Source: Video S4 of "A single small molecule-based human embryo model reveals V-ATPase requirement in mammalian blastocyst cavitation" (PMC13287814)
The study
The authors culture human naive pluripotent stem cells, expose them to dimethyl sulfoxide (DMSO) or other conditions, and examine differentiation towards trophectoderm, the outer layer of the blastocyst, and how fluid-filled cavities arise.

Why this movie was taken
It is the condition without DMSO, to be compared with a DMSO-treated culture filmed the same way. Cells grow in a flat dish in N2B27 basal medium with the ROCK inhibitor Y-27632. The line is not named for this movie. Grey is label-free holotomography, which shows refractive index (brighter means optically denser). Red is LysoTracker Red, a dye for acidic compartments used to track lysosomes, recorded by wide-field fluorescence. Single panel; the methods describe maximum projections of 96 refractive-index slices, 60x objective. The printed clock is time since treatment began, from 49:00:00 to 57:27:00 (h:min:s), about 3 min per frame. Scale bar 20 µm.

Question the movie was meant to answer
Without DMSO, what happens over time to the cells, the contacts between them and their lysosomes, and do any spaces appear between cells?

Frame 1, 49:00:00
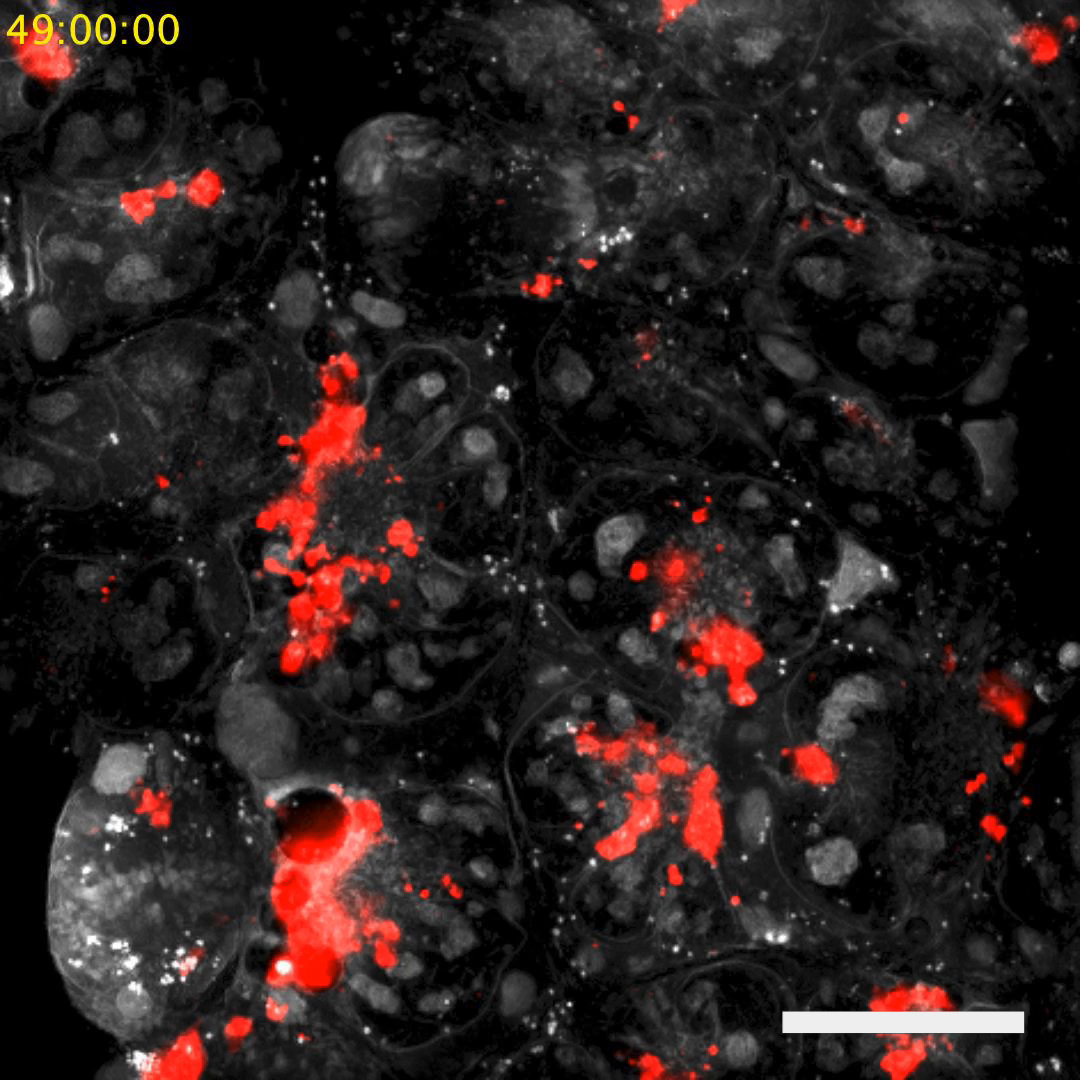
These are human naive pluripotent stem cells, which correspond to the preimplantation epiblast and, unlike primed cells, can still make trophectoderm. In the embryo, trophectoderm seals its junctions and pumps ions and water inward to open the blastocoel. Here the cells have spent 49 hours in N2B27 with Y-27632, which blocks ROCK and so lowers actomyosin tension. Without DMSO, they show what this medium alone does to contacts, lysosomes and any fluid spaces, which should appear as regions of low refractive index.

The cells form a crowded, flat sheet, with neighbours pressed together along thin, curved borders. Several of the largest appear multinucleated: two or more rounded outlines, probably nuclear envelopes with dense nucleoli inside, flank one LysoTracker-positive mass. Failed cleavage under ROCK inhibition could produce this, though deeply lobed nuclei remain possible. Other cells have only scattered acidic spots. One rounded, denser cell carries a faint band across its middle, so it is probably in metaphase; near the top, two dense masses either side of a clear zone suggest another cell in anaphase.

No broad cavity separates the cells. One round, low-index space about 6 µm wide abuts a large acidic clump, and LysoTracker signal covers the half nearest the clump. That favours a vacuole over a gap between cells, although out-of-focus dye could spread there.

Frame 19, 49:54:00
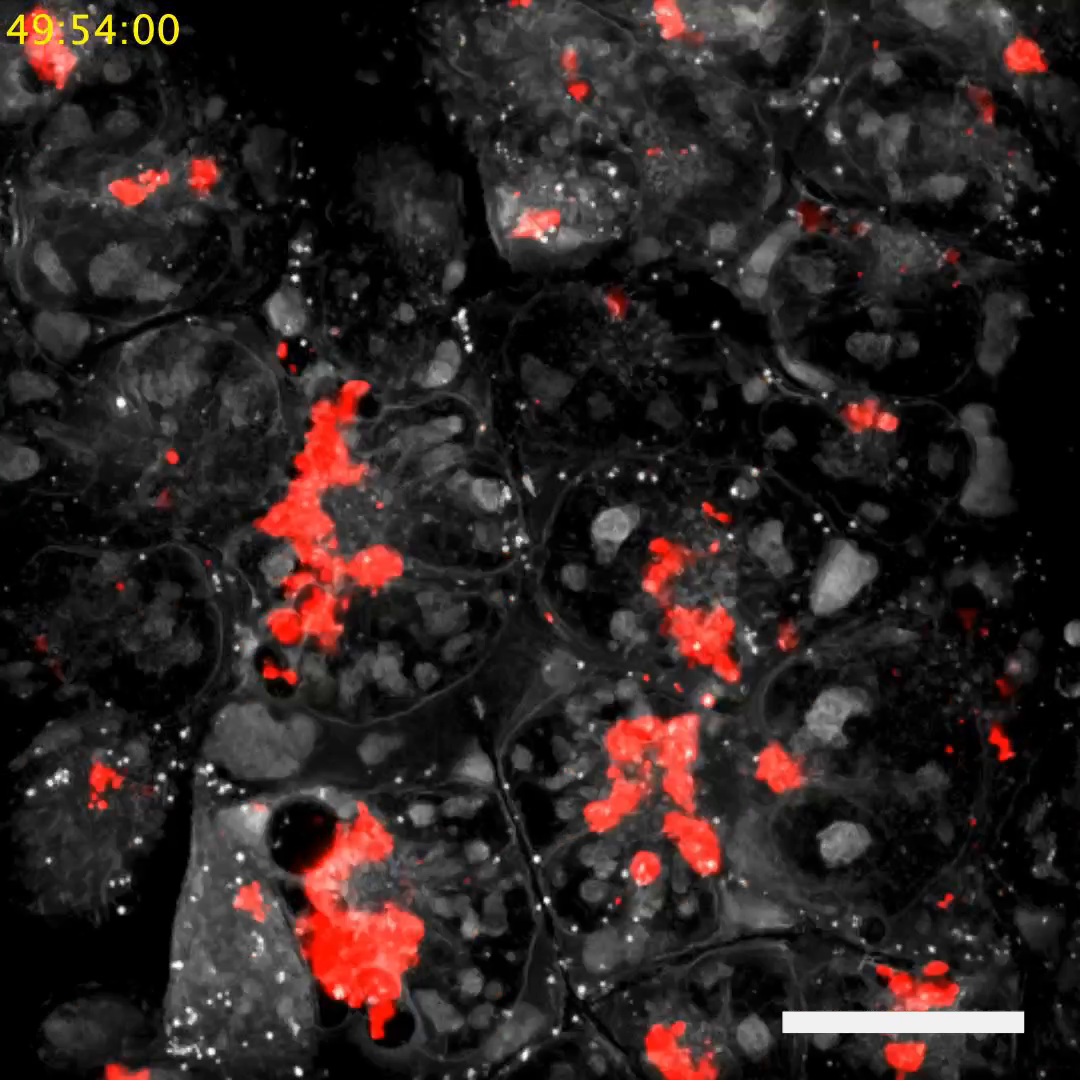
The cells are still proliferating. The rounded cell with the central band completes mitosis: it furrows by 49:18 and is two cells by 49:24. LysoTracker-positive clusters lay toward both ends before cleavage, so each daughter inherits some acidic compartments. The daughters then lose their rounded shape, and one spreads into a wedge against its neighbour by 49:45. The pair near the top, already separating at 49:00 and joined only by a thin bridge at 49:06, has parted by 49:12, and one of its daughters flattens until it is barely denser than the background. ROCK normally supports furrow contraction, so other myosin activators, or incomplete inhibition, presumably suffice here.

Elsewhere, the large lysosome clumps rearrange but stay clustered. The round low-index space keeps its size, between 5 and 6 µm, while LysoTracker signal recedes from about half of it to its edge. At the other end of the same clump, a round, dye-filled body 3-4 µm wide gives way to a dark vacuole holding only a tongue of dye by 49:54. Both changes suggest that these vacuoles belong to the endolysosomal system. Narrow dark clefts, about 1 µm wide or less, have become clearer along some borders, suggesting slight local separation, but no broad cavity has formed.

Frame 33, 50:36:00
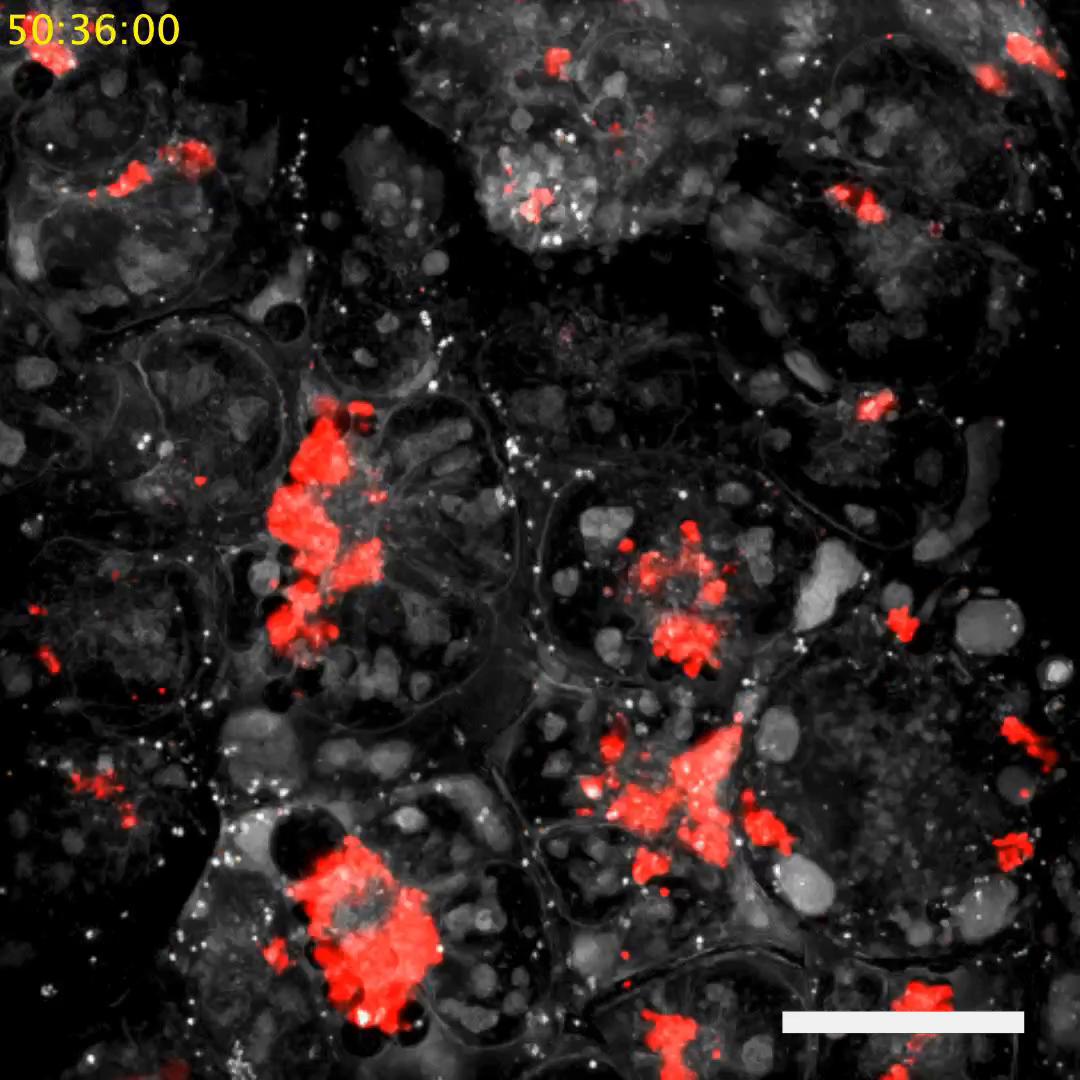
A cell on the right side of the sheet is probably entering mitosis. Until about 50:21 it holds two nucleolus-containing, low-index compartments separated by a tongue of cytoplasm, so it was probably binucleate or had a deeply lobed nucleus. Its nucleoli are still distinct at 50:15, blur by 50:21 and are gone by 50:30, when the compartments give way to one broad, finely granular interior with no clear nuclear outline. Nucleoli normally disassemble as rRNA transcription stops and the envelope breaks down. Its LysoTracker-positive compartments now lie at the periphery among smooth, dense bodies, probably blebs or displaced cytoplasm. No chromosome plate is visible yet, so early injury remains possible.

In non-dividing neighbours, lysosomes encircle granular cores, most clearly in two cells, consistent with dynein-driven gathering around a centrosome-Golgi region. The 6 µm vacuole persists almost unchanged, and round vacuoles about 3 µm wide at the far end of its lysosome clump contain little dye.

The wedge-shaped daughter has become less dense, consistent with post-mitotic flattening. Low-index space has widened beneath the upper cell group, perhaps through cells pulling apart, but it has no sealed, rounded boundary like a lumen.

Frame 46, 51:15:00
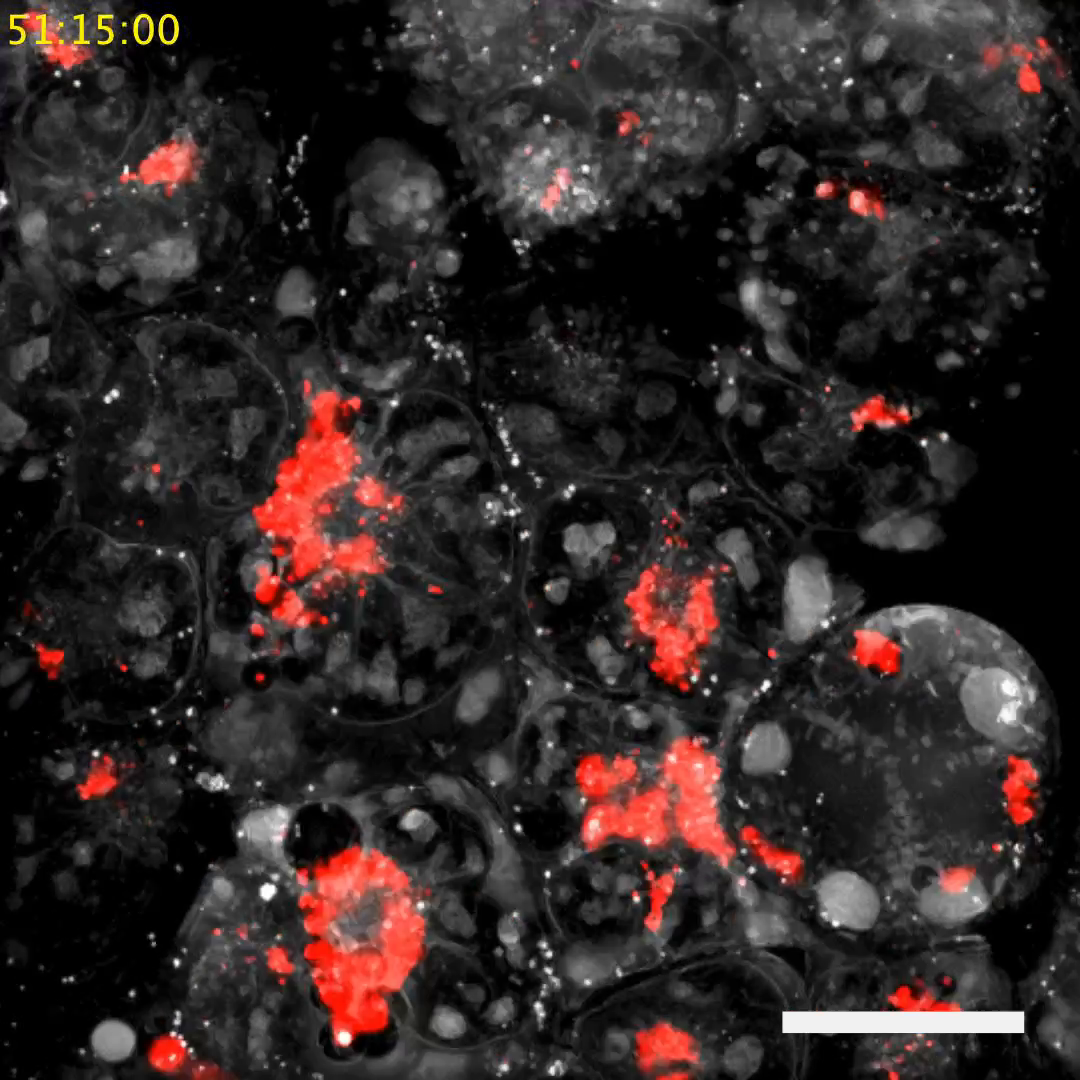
The cell on the right side of the sheet is in mitosis, and its spindle is probably tripolar. From about 50:45 its chromosomes gather out of a broad granular zone into a Y: one arm runs toward the lower edge and two fainter arms diverge above it. By 51:15 the arms are thinner, as at metaphase. Three smooth, organelle-poor zones, probably the half-spindles of three poles, lie between the arms, with short rods, likely mitochondria, kept outside them. A mother with two nuclei would bring extra centrosomes into mitosis, which is a known route to multipolar spindles; ROCK inhibition produces both cytokinesis failure and multipolar spindles in BRCA2-deficient cells (PMC10185344). The chromosomes have not separated, so the cell may still be satisfying the spindle checkpoint.

The free side rounds into a smooth dome from 50:54, despite ROCK inhibition. Osmotic pressure and residual cortical myosin could drive this. The dense smooth bodies at the periphery now mostly lie within this outline, so they are more likely displaced inclusions than blebs. LysoTracker-positive clusters stay peripheral, spread around the three zones.

Neighbouring lysosomes remain clustered around granular cores, the large vacuole persists, and no sealed lumen has appeared between cells.

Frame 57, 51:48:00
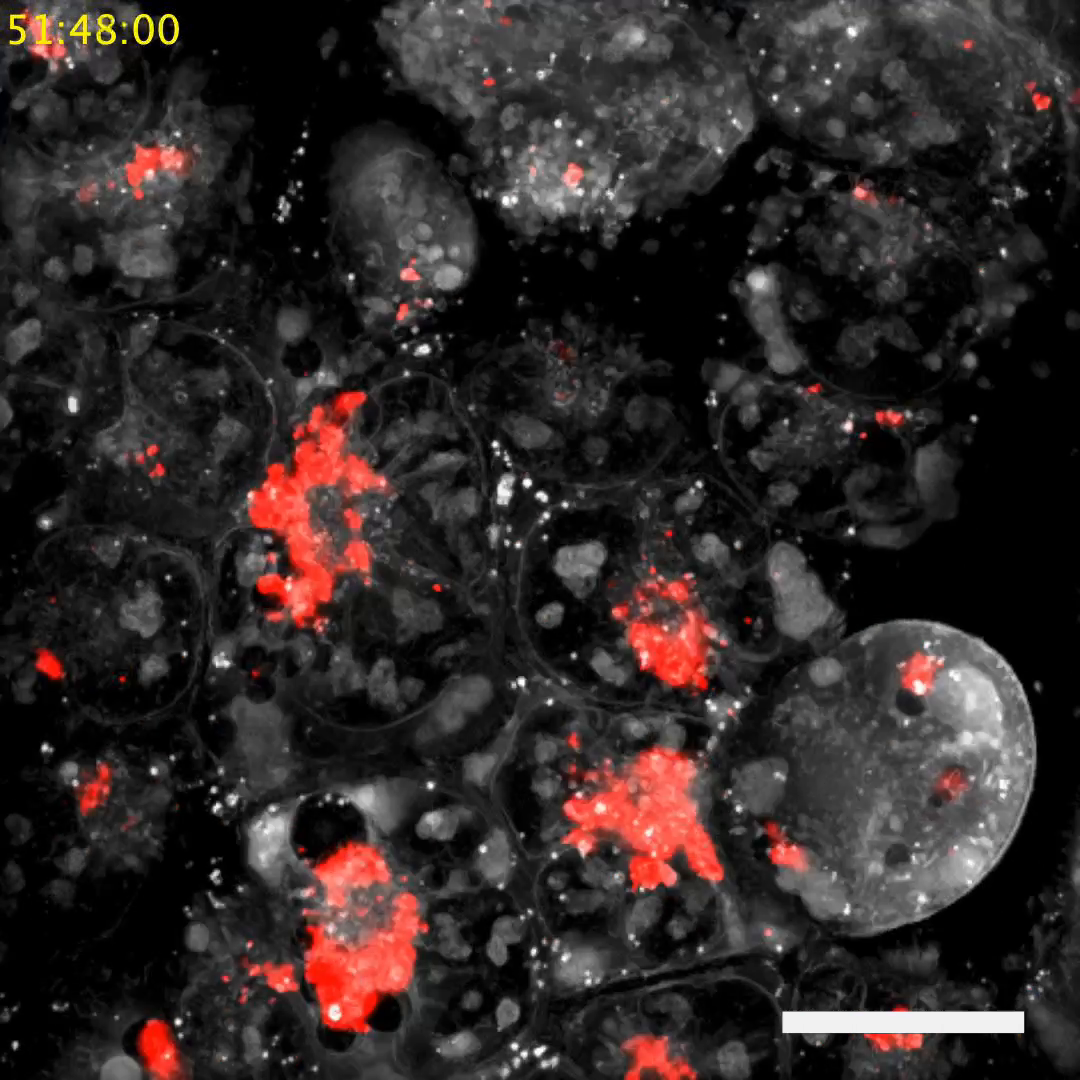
The dividing cell has not separated its chromosomes, so it is probably still in metaphase. Its three-armed plate stays recognisable until about 51:27 and then fades under denser cytoplasm; at 51:48 only a faint, incomplete band remains, with no separated chromosome masses or furrow. About an hour has passed since the plate formed. Spindle-checkpoint signalling could be holding it there, as a tripolar spindle leaves more attachments to complete, but the movie cannot test this.

The cell narrows from about 27 to 24 µm and its free side becomes denser, consistent with rounding upward. Cytoplasm now seems to overlie the clear spindle zones, partly a projection effect that could also hide the plate. Its dense bodies lose their outlines and spread along the margin, so they look more like deformable cytoplasm than solid inclusions. LysoTracker-positive clusters shift inward from the free side, and small vacuole-like spaces appear near them.

Near the upper group, a smooth oval body enlarges and gains acidic spots at its lower end. It lies where the flattened daughter of the earlier upper division was, so it is probably that cell rounding up again. Neighbouring lysosome clumps and the large vacuole persist, and no sealed lumen has formed.

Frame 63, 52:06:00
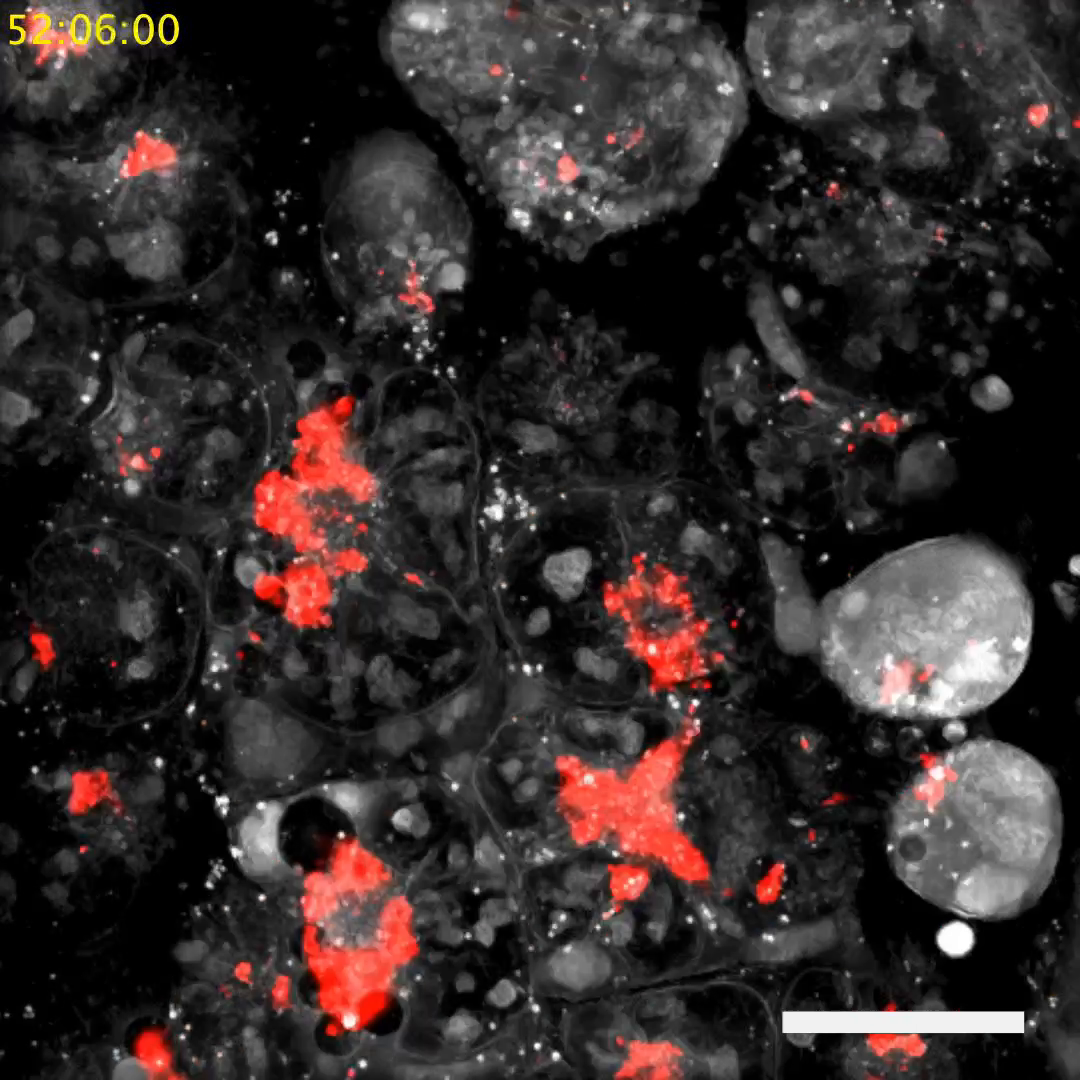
The mitotic cell leaves its long metaphase and divides in three, as its Y-shaped plate implied. The cell is still rounded at 51:54. At 51:57 three banded chromosome masses lie around a common centre: two in the swelling free side, which indents between them, and a curved one beside the sheet. By 52:03 three cell bodies surround this centre, where strands of LysoTracker-positive compartments and thin cytoplasm still converge. At 52:06 two dense, rounded daughters about 14 to 17 µm wide stand apart, with small bodies between them, while the third stays flat and pale against its neighbour. Cleavage takes roughly 10 minutes despite Y-27632.

The spindle checkpoint was therefore satisfied or escaped, but the outcome is abnormal: sharing chromosomes among three poles normally leaves the daughters aneuploid, though no DNA marker shows that here.

Each daughter inherits LysoTracker-positive compartments, mostly on the side facing the cleavage centre; the third also keeps a separate clump. The neighbouring lysosome clump extends an arm after the mother withdraws. The 6 µm vacuole persists, and the gap between the daughters is open, not a sealed lumen.

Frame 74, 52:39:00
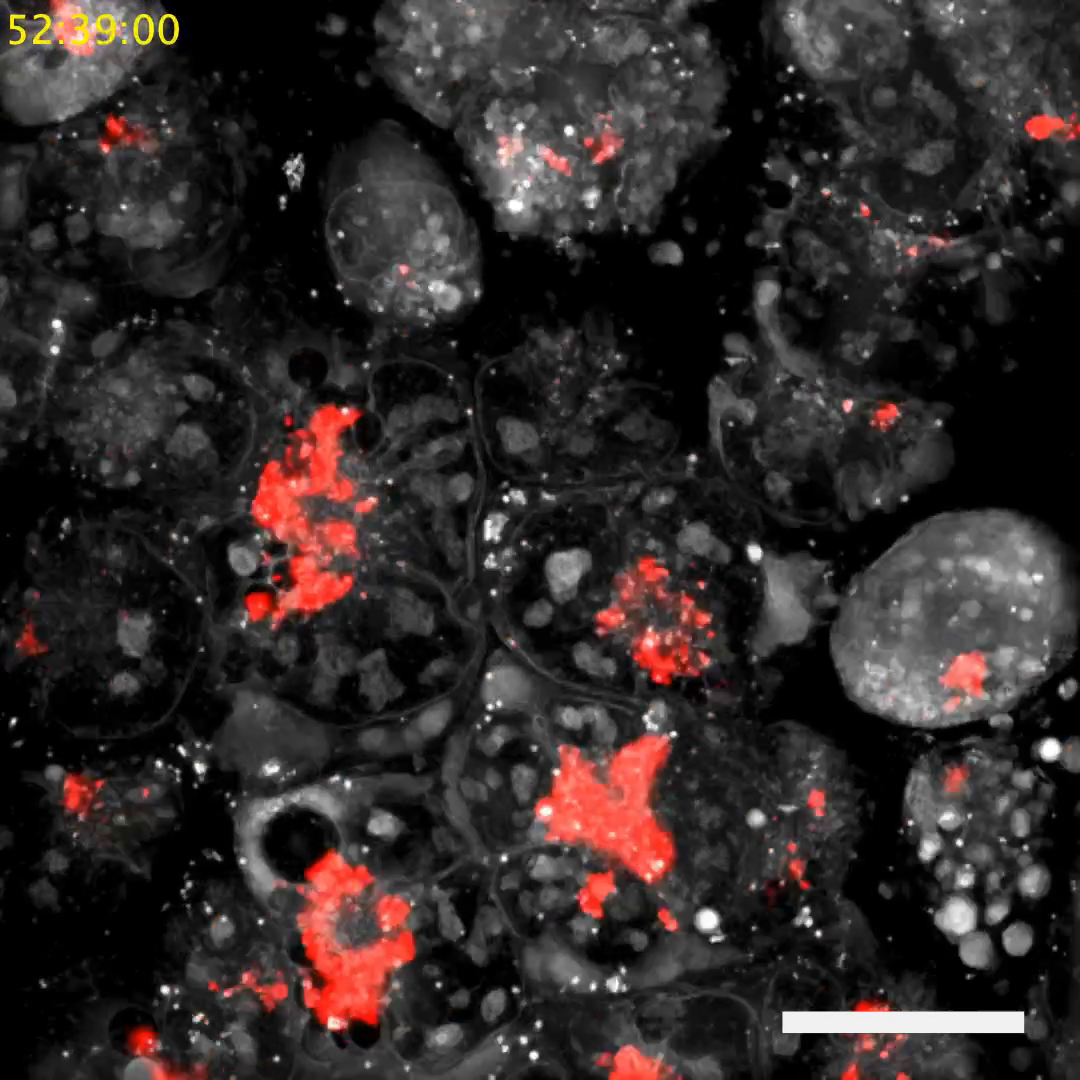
The three daughters behave differently: the lower free one blebs violently, while the upper one stays whole and the third spreads against the sheet. The lower daughter's smooth outline becomes irregular by 52:18 and lobed by 52:24, then dense globules about 2-4 µm wide crowd its lower half by 52:39. Its LysoTracker-positive cluster shrinks but does not vanish, and the half facing its sister keeps ordinary granular cytoplasm. Exaggerated post-mitotic blebbing and early apoptosis after a tripolar division would look alike here, and no caspase or DNA marker separates them. ROCK normally drives blebbing, so inhibition may be incomplete or another force may act.

The upper daughter widens from about 17 to 20 µm and becomes less dense, suggesting swelling or early spreading, as its lysosomes consolidate into one clump. In the third daughter the compact chromosome mass has dispersed into a pale, finely granular area, as when chromatin decondenses at mitotic exit, and its acidic spots sit with granular cytoplasm on its free side.

Dense cytoplasm now rims the unchanged 6 µm space, strengthening the vacuole reading. No sealed lumen forms between cells.

